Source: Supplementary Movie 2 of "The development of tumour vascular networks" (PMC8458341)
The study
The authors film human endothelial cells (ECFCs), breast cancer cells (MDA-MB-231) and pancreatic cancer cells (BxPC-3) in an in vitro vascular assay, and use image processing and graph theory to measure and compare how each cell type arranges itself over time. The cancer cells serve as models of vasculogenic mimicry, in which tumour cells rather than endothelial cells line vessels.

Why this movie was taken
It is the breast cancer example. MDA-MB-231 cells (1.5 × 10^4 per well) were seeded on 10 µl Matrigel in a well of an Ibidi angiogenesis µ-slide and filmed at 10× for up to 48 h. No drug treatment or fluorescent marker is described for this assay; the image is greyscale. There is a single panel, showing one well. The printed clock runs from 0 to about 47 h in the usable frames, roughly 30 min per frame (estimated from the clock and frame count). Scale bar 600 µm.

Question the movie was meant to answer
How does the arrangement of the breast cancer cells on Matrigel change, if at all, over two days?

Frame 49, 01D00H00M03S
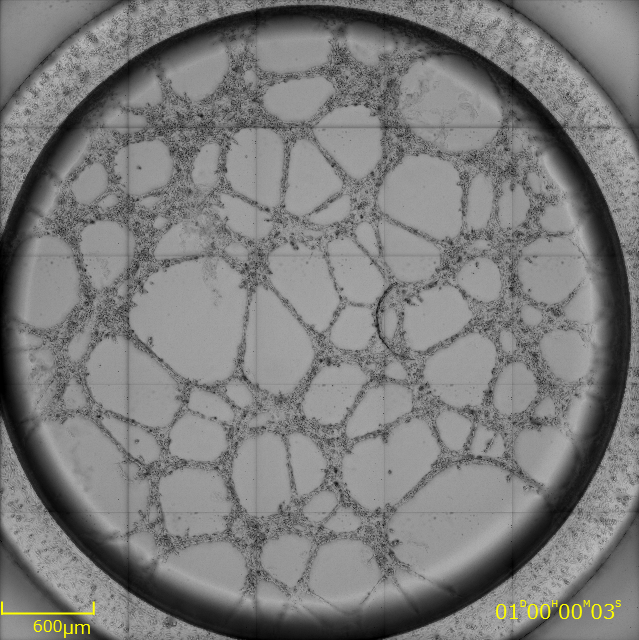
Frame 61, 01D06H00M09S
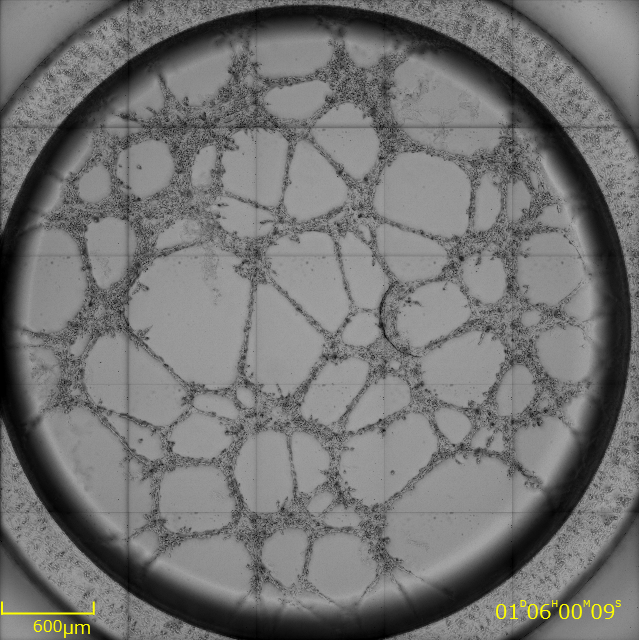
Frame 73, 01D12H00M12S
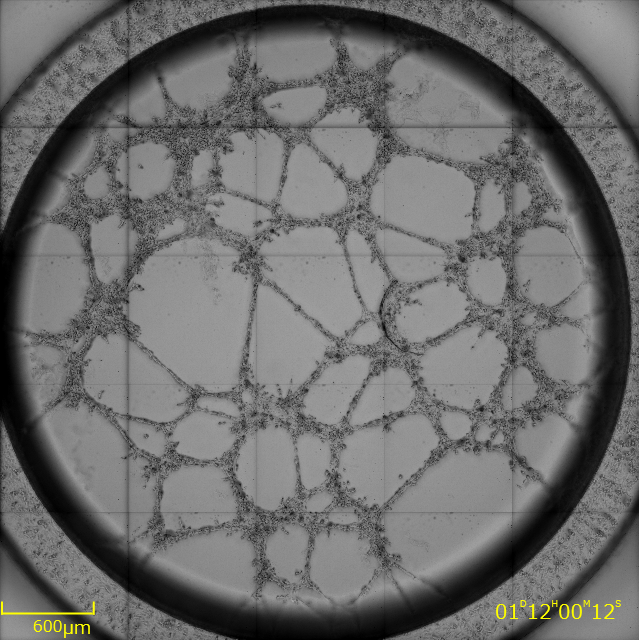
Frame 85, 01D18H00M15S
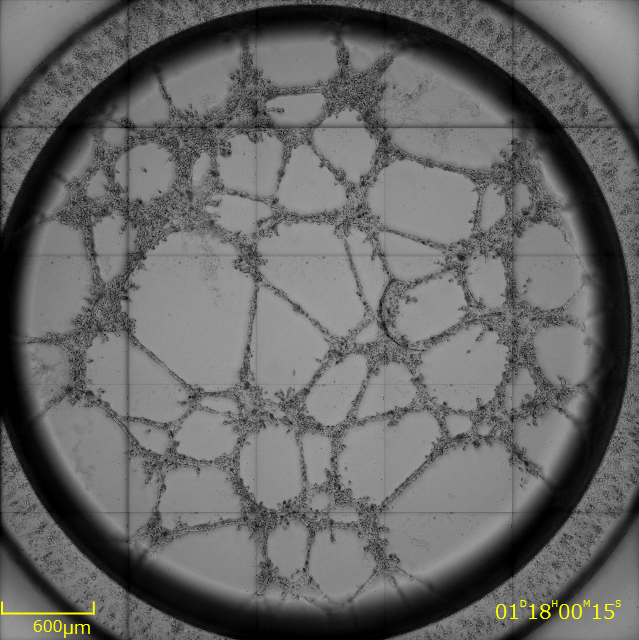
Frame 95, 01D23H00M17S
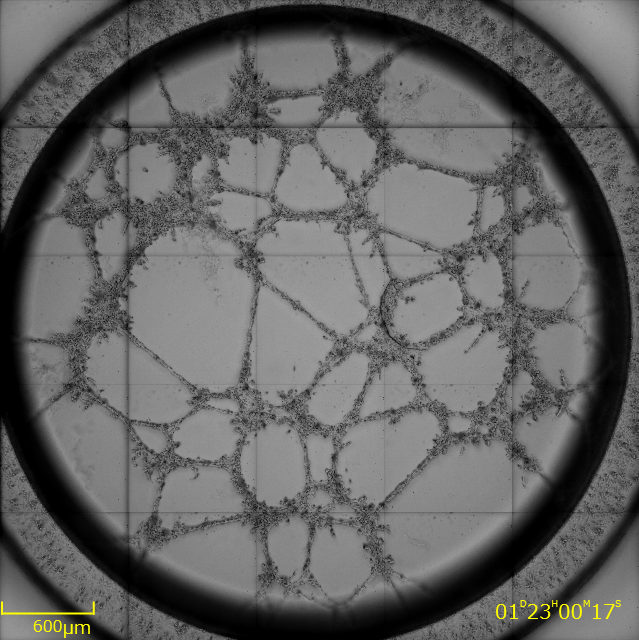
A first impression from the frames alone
Late spikes concentrate on nodes and thick bands, while long taut partitions stay comparatively smooth. Seen: from about 21-24 h spiky groups appear in many parts of the well within a few hours and become abundant on nodes and crowded bands. Long straight partitions remain mostly smooth to 47 h, for example the diagonal cord below the large space and the thin central strands. A curved, hook-like row also grows from a nearly stationary cord over the squarish space in the lower left from about 39 h. Inference: crowding or low local tension may permit outgrowth, while tension along a thin strand keeps cells aligned. The broadly shared onset suggests a common clock such as matrix weakening, thickening of nodes or medium change. Thin strands also have fewer cells, so spike number must be normalised.

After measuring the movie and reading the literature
Breast cancer nets sprout cells from thick parts
After about a day on gel, one filmed net of breast cancer cells put out small spikes of cells into its empty spaces, more often from thick crowded parts than from thin strands, about as expected from how much tissue each part holds.

What cannot be settled here comes first. Tension, cell number, depth and matrix breakdown were not measured, and no strand was cut, so the cause is untested. There is one filmed well.

What is seen is clear. The MDA-MB-231 cells pull together into a net with smooth edges, and from about 22 h those edges put out short spikes into the empty spaces. Two were followed by eye: at a node below the large gap a pointed cell at frame 47 becomes a rosette, and a lead cell moves on ahead of it; in the lower-left gap one cell at 38 h becomes a curved row by 46 h. Density rises gradually from about 0.5-0.75 to 1.5 per mm of border by 38 h, earlier in some quadrants than others. That speaks against one sudden trigger. The BxPC-3 well, filmed alike, grows smoother, and image texture is steady, so the camera is not the cause. A second MDA-MB-231 well, in Fig. 1b, looks similar but was not counted.

Spikes favour thick parts. At frame 94, 46 of 66 lie on thick bands and 4 on thin strands; in 15 of 21 gaps with both kinds of border the thick one has the higher rate, 2 reversed. At frame 79 it is only 10 of 23, 4 reversed. The pooled ratio is 5.0 (3.3-8.2), but it falls to about 2 when width is read differently, once with an interval touching 1. I would defend twofold to sixfold.

The tension idea does not gain from this. Per tissue area the thick-to-thin ratio is 1.3 (0.87-2.1), and 0.4-0.9 with earlier widths. Three of 12 detector settings did leave thin strands short. At equal width straighter borders had more spikes, significantly in two of three frames, though straightness is a weak proxy. The simplest reading is that cells leave where tissue is plentiful; the high rate on mid-width bands shows this is not the whole rule. Some tips, mainly at frames 61 and 85, may be cells left by receding edges.

The paper plots edges, nodes, thickness and graph measures, and mentions no spikes. Fibroblasts sprouting above a critical density on Matrigel and stellate MDA-MB-231 clusters are already in print, and in engineered breast tissue invasion occurs where stress is highest. What is left as new is modest: a timed contrast within one tumour cell net.

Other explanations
1. Low tension permits outgrowth, taut strands suppress it (first reader). About 0.12. For: long thin strands look nearly bare; under strict detector settings the per-area ratio reached 3-4 with intervals just above 1 (3 of 12 settings). Against: at matched width, straighter borders had more spikes, not fewer: 2.07 (1.33-3.31) at frame 79, 2.48 (1.48-4.37) at frame 88, 1.49 (0.88-2.58) at frame 94. Straightness is only a proxy, and curved gap corners may hide spikes from the detector. The needed test, cutting a strand, cannot be run.
2. Cells left behind by receding borders. About 0.1 as main cause. For: tips lay in earlier cord body more often than depth-matched gap positions at frame 61 (28 against 18 % at 6 h), frame 85 (18 against 9 %) and frame 94 (12 against 6 %). Against: the excess is small, absent at frames 73 and 91 (11 against 13 %, 7 against 6 %), and outgrowth can be followed in two places.
3. Focus or brightness drift. About 0.03. Brightness falls 168 to 130 but texture stays 35-41; BxPC-3 declines.
4. Common clock, such as a medium change. About 0.05. Rise is gradual and staggered; no medium change is described.
5. Spikes and width not independent. A real contribution of unknown size: the ratio moves between 1.8 and 6 with the way width is read.

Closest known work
Nearest, PMC12524158 (opened, passages): MRC-5 fibroblasts form cords on Matrigel and, above a critical density, invade and sprout from aggregates. Same: crowded places sprout, same kind of assay. Differs: fibroblasts, different seeding densities. Left as new: the contrast between bands of one tumour cell net, with a time course.
PMC3848934 (opened, passages): MDA-MB-231 clusters embedded in Matrigel become stellate with BMP4, dependent on metalloproteinases, days 7-14. Same line, gel and shape; differs in BMP4, time and geometry.
PMC3720598 (opened, passages): commentary on Boghaert 2012; breast cancer cells in engineered ducts invade from ends, where stress is highest. Same: shape sets the site. Differs: collagen, mixed tissue; high stress goes with invasion, though weakening host cells alone frees invasion everywhere.
PMC13768457: seen in search only; compaction shapes MDA-MB-231 spheroid invasion.
PMC13256714, PMC8409287, PMC13362414 (opened, keyword passages only): vasculogenic mimicry nets; no late spikes in the passages returned.

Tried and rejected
Two segmentations dropped (seams merged, borders too loose); one without a gap size limit gave false spikes early. A check gave no output; rerun as a check. ECFC counts after frame 70 invalid, almost no border left. Frames 96-97 are black. Many short spikes on thick bands are missed (overlay), so counts are lower bounds. My earlier idea that the contrast falls with earlier widths because spikes later thicken the band was dropped: a half-hour lag gives the same fall.

